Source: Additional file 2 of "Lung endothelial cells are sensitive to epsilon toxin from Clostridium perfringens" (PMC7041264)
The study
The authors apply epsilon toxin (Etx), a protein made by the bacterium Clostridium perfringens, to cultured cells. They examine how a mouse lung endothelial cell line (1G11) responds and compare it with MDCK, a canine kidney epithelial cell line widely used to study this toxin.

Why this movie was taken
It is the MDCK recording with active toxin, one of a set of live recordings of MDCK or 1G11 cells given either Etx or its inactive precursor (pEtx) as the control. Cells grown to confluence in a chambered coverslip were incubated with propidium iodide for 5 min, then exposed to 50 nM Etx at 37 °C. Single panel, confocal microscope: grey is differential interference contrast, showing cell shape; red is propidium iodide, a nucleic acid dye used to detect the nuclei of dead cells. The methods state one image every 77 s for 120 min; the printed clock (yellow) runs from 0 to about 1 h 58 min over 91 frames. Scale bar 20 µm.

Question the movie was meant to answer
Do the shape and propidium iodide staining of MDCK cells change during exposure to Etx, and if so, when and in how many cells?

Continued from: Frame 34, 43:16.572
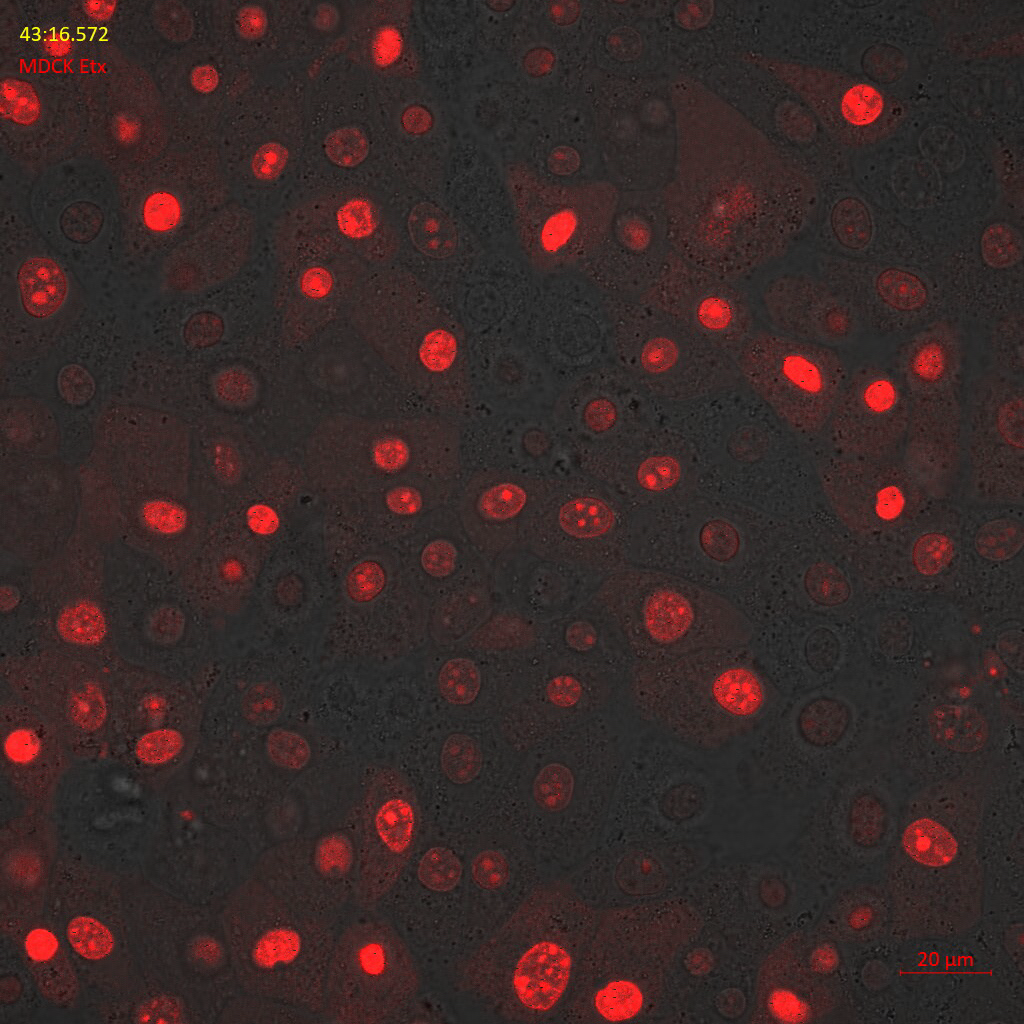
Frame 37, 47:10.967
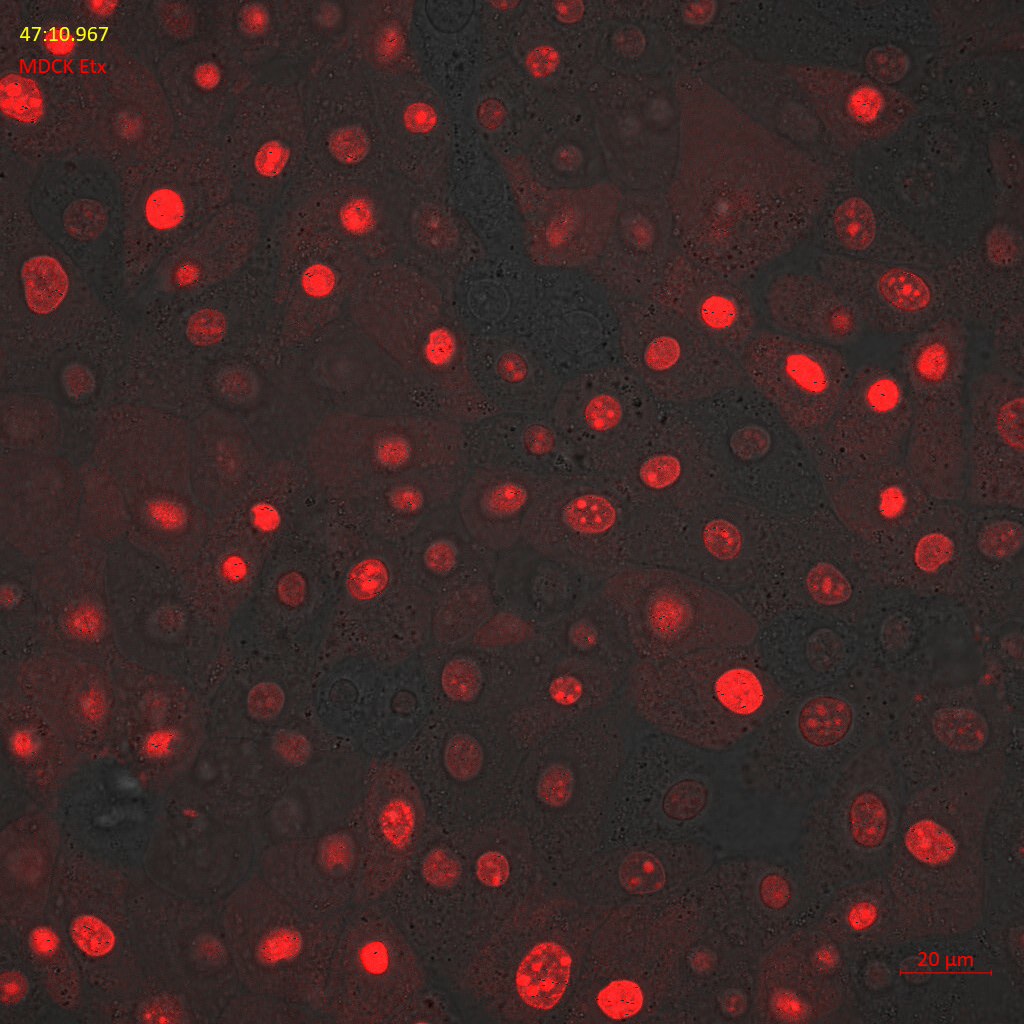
The late-responding MDCK cells now fail in turn, each going from trace dye to clear stain within about four minutes. Several right-half nuclei that were dim at 43:17 now show bright nucleoli against a stained nucleoplasm, as do others at upper left and lower right. Their course repeats that of the earlier cells, so these cells probably lagged in reaching a damaging pore load rather than resisting the toxin.

Several cells, including a group at upper centre, still have nearly dark nuclei and cytoplasm beside strongly stained neighbours, again indicating cell-by-cell failure.

In cells further along, nucleoli disappear into an even nuclear glow, and one left-centre nucleus becomes smaller and notched. That could be deformation by a swelling cell body or a tilt through the focal plane. An elongated nucleus at upper centre blurs and dims, while its cytoplasm stays stained; defocus is likelier than dye loss, though nuclear breakdown is possible. The pale body I called a possible bleb is gone within 78 s, favouring drifting debris.

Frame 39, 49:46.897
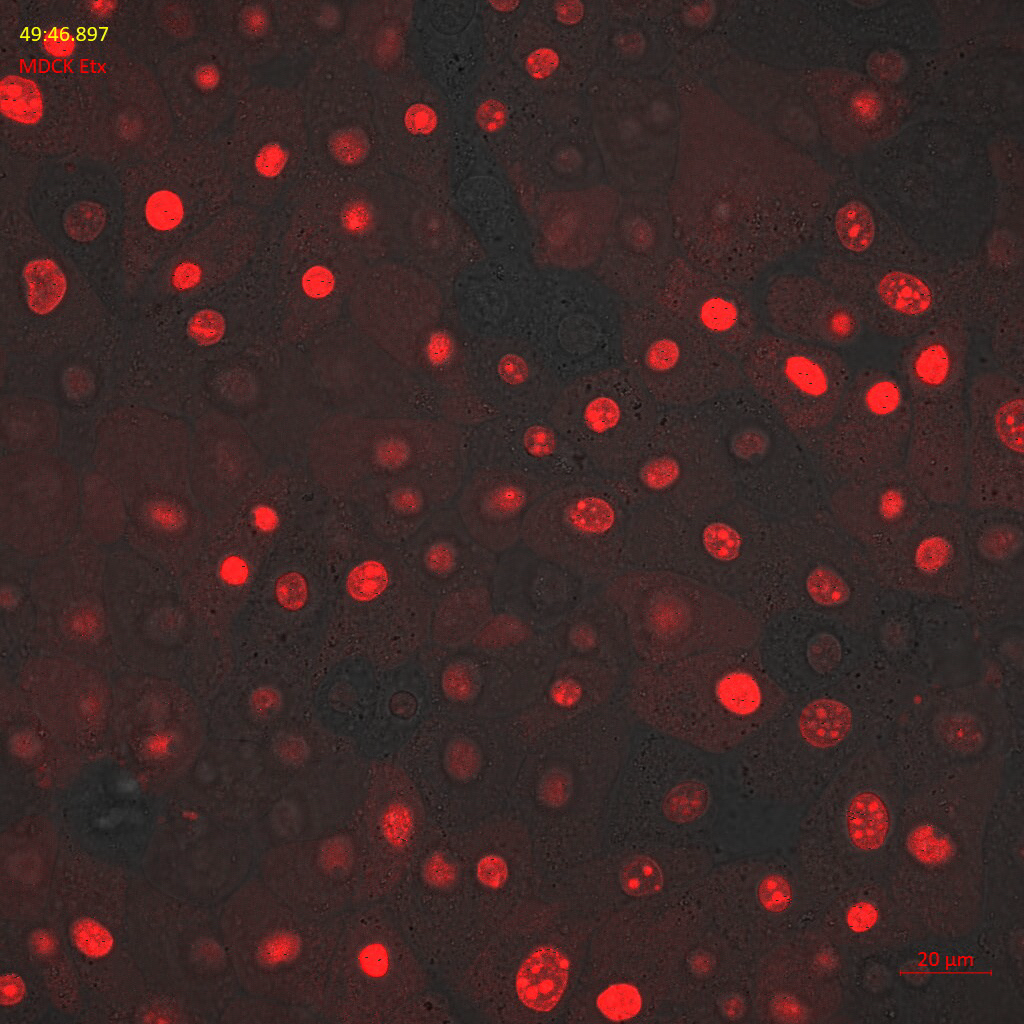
The MDCK cells that lagged are still filling with propidium iodide, while a small group goes on excluding it. In the lower right, one oval nucleus goes from modest stain to seven or so bright nucleoli within 2.6 minutes, and a smaller neighbour and a few nuclei near the centre strengthen step by step. This continues the sustained leak. A pale nucleus beside them gains only a little, so rates still differ between adjacent cells.

The upper-centre cells remain nearly dark in both nucleus and cytoplasm, their nuclear envelopes crisp. Probably they carry fewer working pores or repair the membrane better, but they look altered, not clearly healthy.

Many already stained nuclei, mostly at left and along the top, blur and dim while their cytoplasm stays stained. Others sharpen, so uneven height changes or tilt of the sheet explain this better than dye loss. Two bright nuclei, at far left and lower right, become indented, perhaps pressed by a swelling cell body. No attached cell visibly leaves the sheet.

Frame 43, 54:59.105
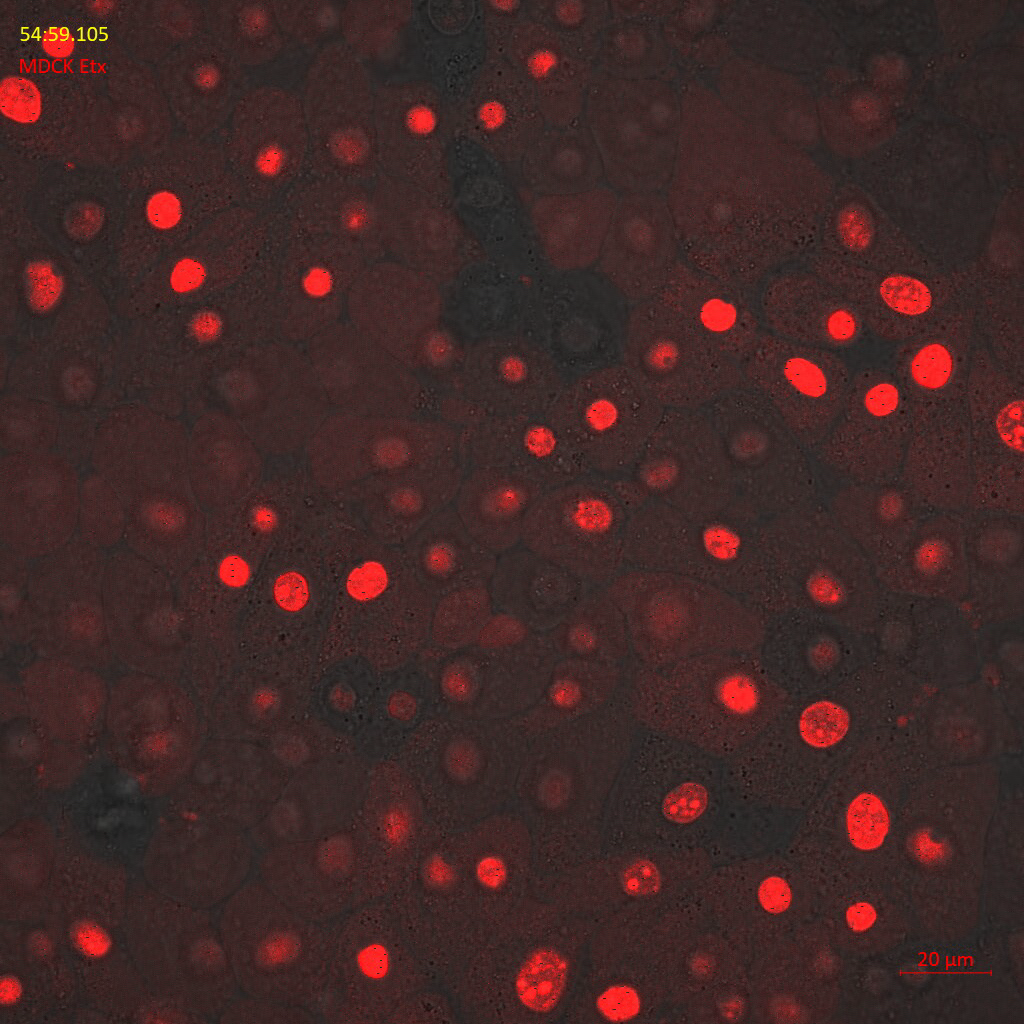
Dye uptake now spreads to some of the remaining resistant MDCK cells. Two adjacent cells left of centre, nearly dark at 49:47, gain weak nuclear stain step by step, while their cytoplasm stays darker than their neighbours'. The upper-centre group still excludes the dye at nearly 55 min, so susceptibility differs widely within one monolayer.

Already leaky cells continue toward saturation. In the lower right, one nucleus goes from separate bright nucleoli to an almost even glow as its nucleoplasm catches up, and the nuclei around it fill at different rates. Dye probably reaches RNA-rich nucleoli early and then occupies DNA throughout.

Some leaky cells also start to change shape. Along the top and left of the sheet, granules vanish from dye-stained cytoplasm and fine curved outlines appear between neighbours, while their nuclei dim or show only part of their profile. Water entry lifting cell tops through the optical section would do this, though focal drift or nucleic acid loss cannot be excluded. A nucleus at lower right becomes cup-shaped, perhaps indented by swelling cytoplasm. The sheet remains attached.

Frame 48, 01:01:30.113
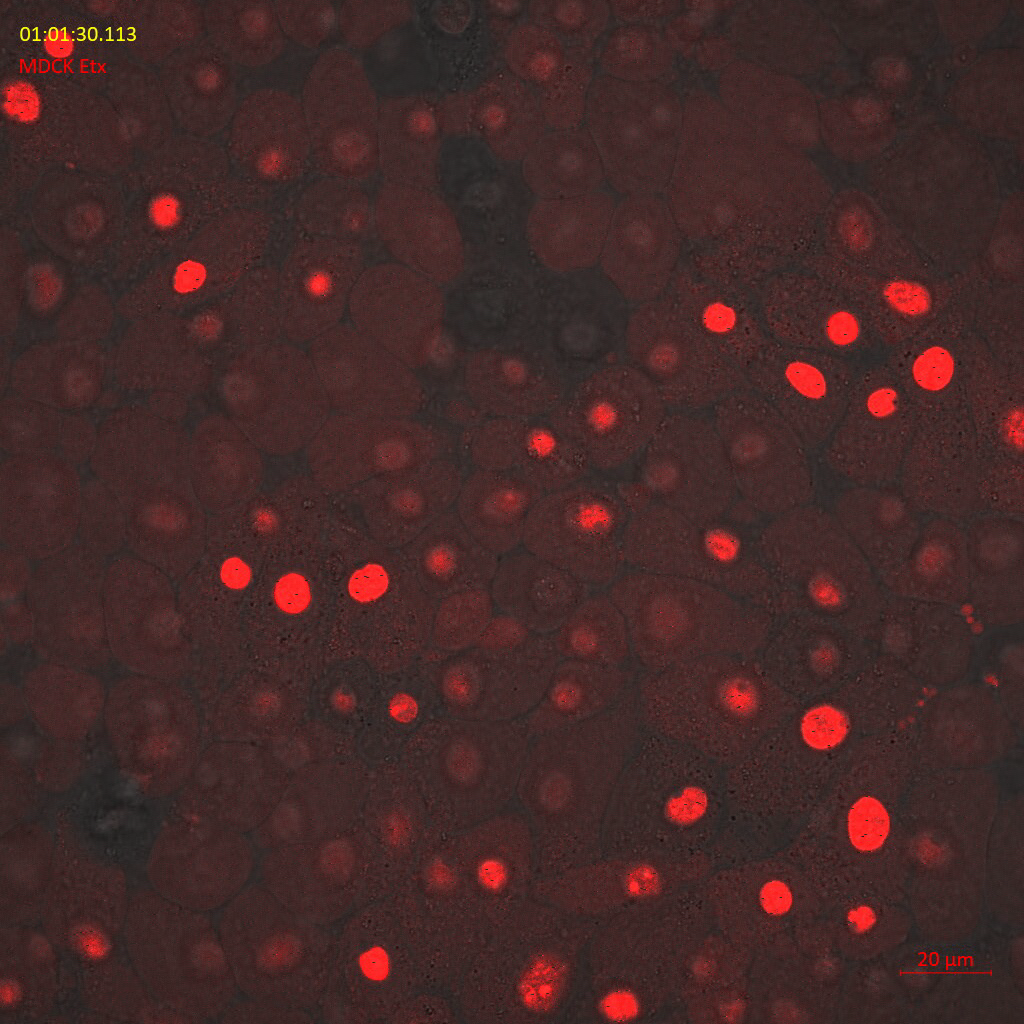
The permeabilized MDCK cells are probably swelling and doming upward. Across the upper and left sheet, their dye-stained cytoplasm resolves into smooth, rounded profiles with dark clefts between them, while many nuclei there dim and blur gradually. An optical section through raised cell tops, above the nuclei, would look like this. Water drawn in through leaky membranes could drive it, although focal drift may contribute and loss of dye or nucleic acid remains possible. The clefts need not mean that cells have separated at their bases; none visibly leaves the sheet.

Late dye entry continues. Of the two lagging cells left of centre, the right-hand nucleus strengthens clearly after about 57 min and its neighbour less, while both cytoplasms stay dark. In the lower right, two nuclei lose their distinct nucleoli in a more even glow, through further filling or partial saturation. The upper-centre group still excludes dye after an hour, so its resistance is prolonged.

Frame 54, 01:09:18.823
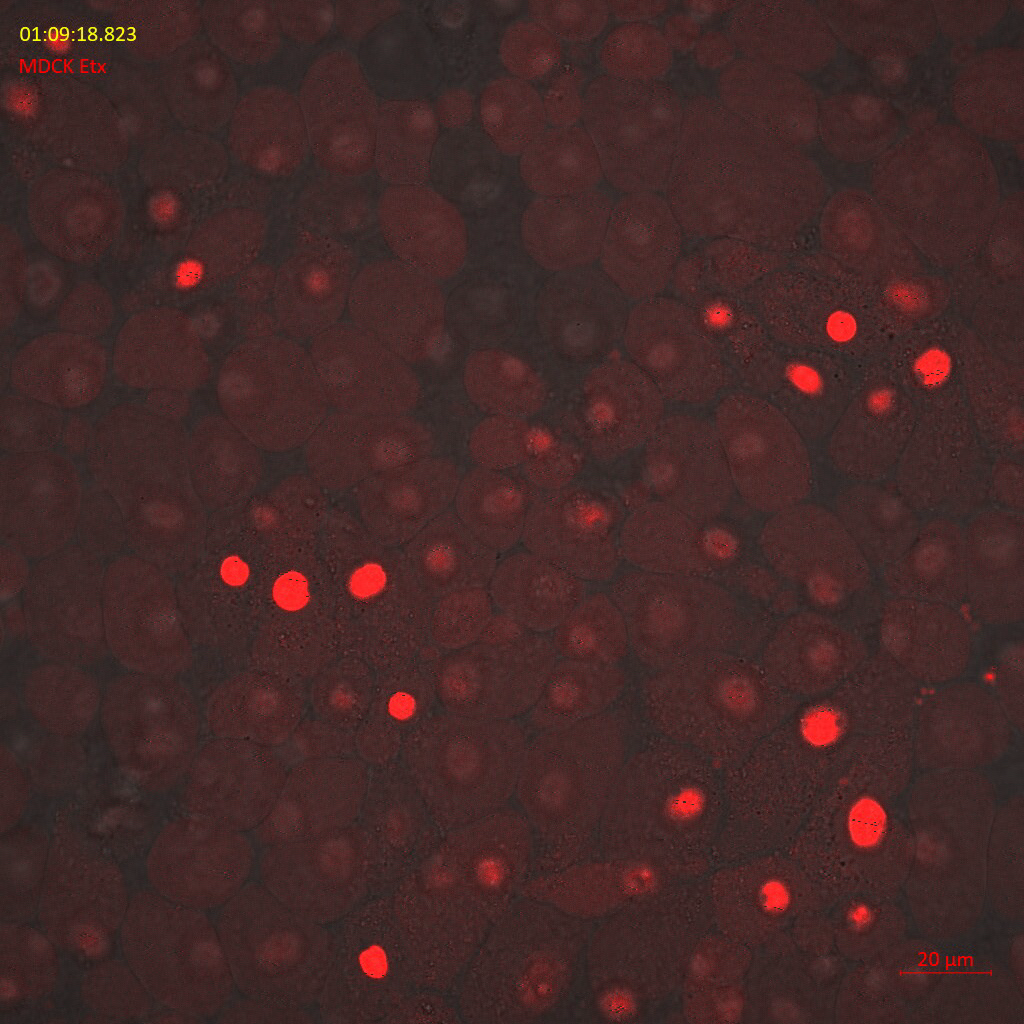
Swelling now spreads through most of the permeabilized MDCK sheet. In the right half and along the lower edge, granular cytoplasm with poorly marked borders gives way, cell by cell over about eight minutes, to smooth, rounded, dye-stained profiles separated by dark clefts, as happened earlier at upper left. Water entry probably lifts the plasma membrane into domes or large blebs that exclude organelles; small smooth circles among the larger profiles would fit blebs.

Many bright nuclei, including several at upper right and far left, dim and show smaller profiles as these domes appear. Cell tops rising through the optical section explain part of this. In one 78 s step, at about 1:02:49, many less intensely stained nuclei across the field dim together, by roughly a quarter, which cells swelling independently would not do, so a focal shift probably contributes. Nucleic acid loss is also possible.

Of the two lagging cells left of centre, the right-hand nucleus now glows evenly, and their cytoplasm has nearly lost its dark contrast, so their barriers too are failing. The upper-centre nuclei remain almost unstained; slightly higher cytoplasmic signal there could be early leakage or blur from neighbours. Yet the group's top-edge cell already has a smooth, round outline without visible dye, so its shape probably fails before its barrier to dye. Cells still hold their places.

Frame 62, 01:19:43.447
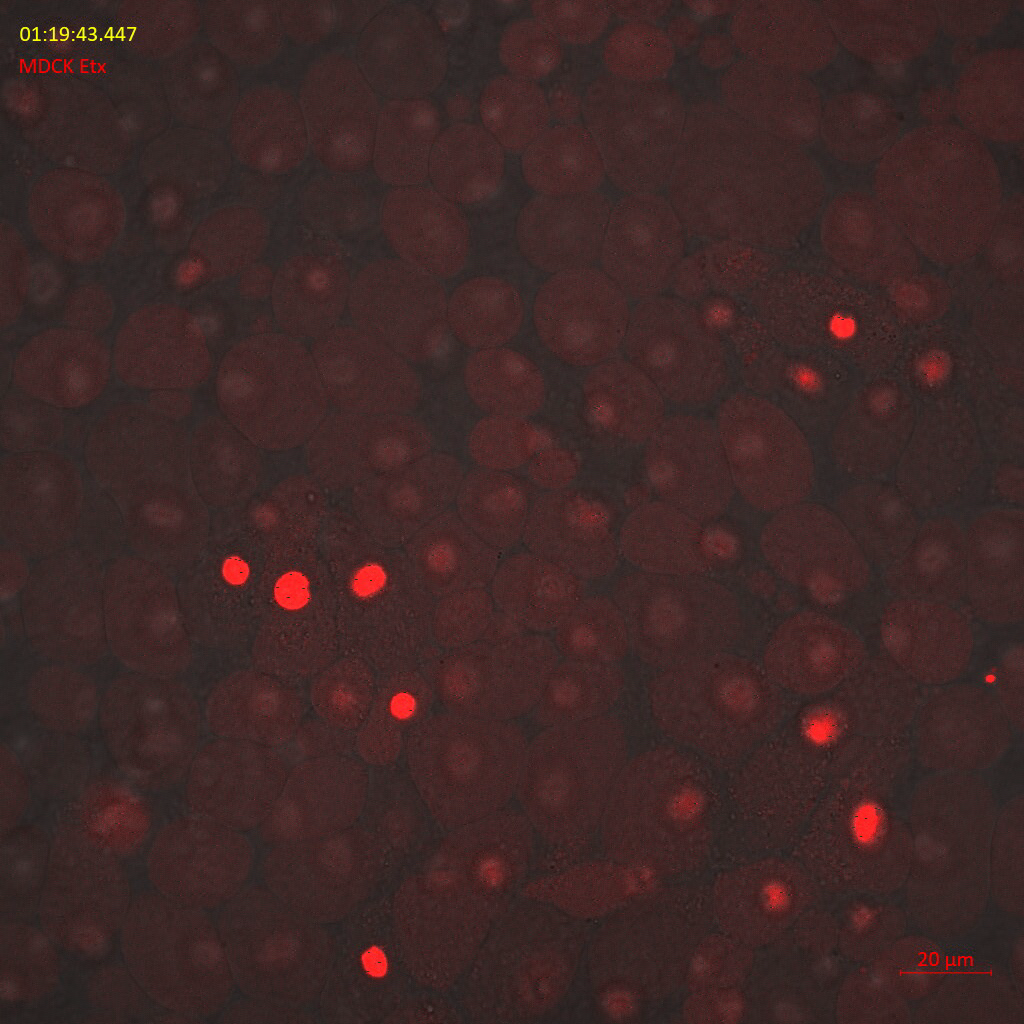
The last resistant MDCK cells are now failing. In the upper-centre group, cytoplasm that stayed dark for over an hour gains propidium iodide steadily, and by 1:19:43 three cells match their neighbours, so their resistance was a long delay. The cell at the top edge has only a weak signal. All four are smooth, rounded profiles like the rest. The top-edge cell had this shape by about 1:09, yet its dye rises above the surrounding haze only after about 1:15. Rounding therefore precedes visible dye entry there, as expected if pores pass ions and water before enough dye accumulates to be seen. Nuclei in the group remain pale, perhaps because they already lie below the optical section.

At lower left, a wrinkled, unstained body gradually takes up dye; it may be a loose cell or remnant losing its barrier late.

Bright nuclei at upper and lower right dim steadily in place, while several at centre-left, amid still granular cytoplasm, stay saturated. This unevenness fits cell tops rising locally through the section, but DNA or dye loss remains possible. Most domes change little, so swelling may be nearing a plateau, without visible detachment.

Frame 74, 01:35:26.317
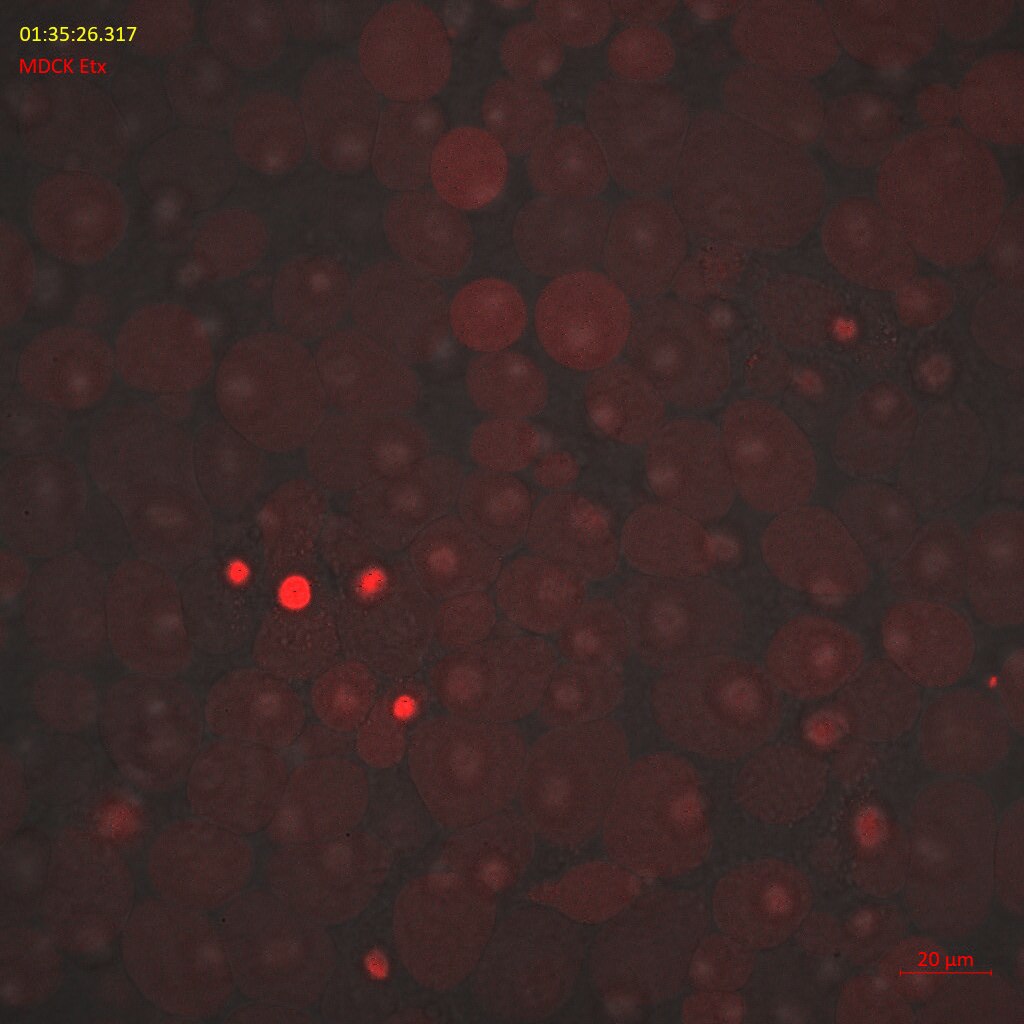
The latest MDCK cells to leak keep loading propidium iodide until they outshine the others. In the upper-centre sheet, two neighbouring cells, then a third just above, and by the end a fourth near the top edge, become evenly and more strongly stained and almost perfectly round. Their signal climbs steadily for the whole 16 min, by about 40 to 50% in the neighbouring pair, without a sudden jump, and their pale nuclear spots stay visible in transmitted light. Continued slow dye entry and binding to cytoplasmic RNA would do this; nothing here shows a nuclear envelope rupturing.

The other domes go the opposite way: their cytoplasmic stain falls by roughly a sixth. Cells side by side under the same light diverge, so bleaching or focus alone is unlikely. Cells that have leaked longer may be losing RNA, by escape or breakdown, or diluting it as they swell.

Saturated nuclei at centre-left and right keep dimming and narrowing without their cytoplasm brightening, through displacement below the section, slow loss to the medium, or both. Some of the last granular, flatter cells at lower right round up, so swelling has plateaued in most cells but not all. The cells still hold their places.

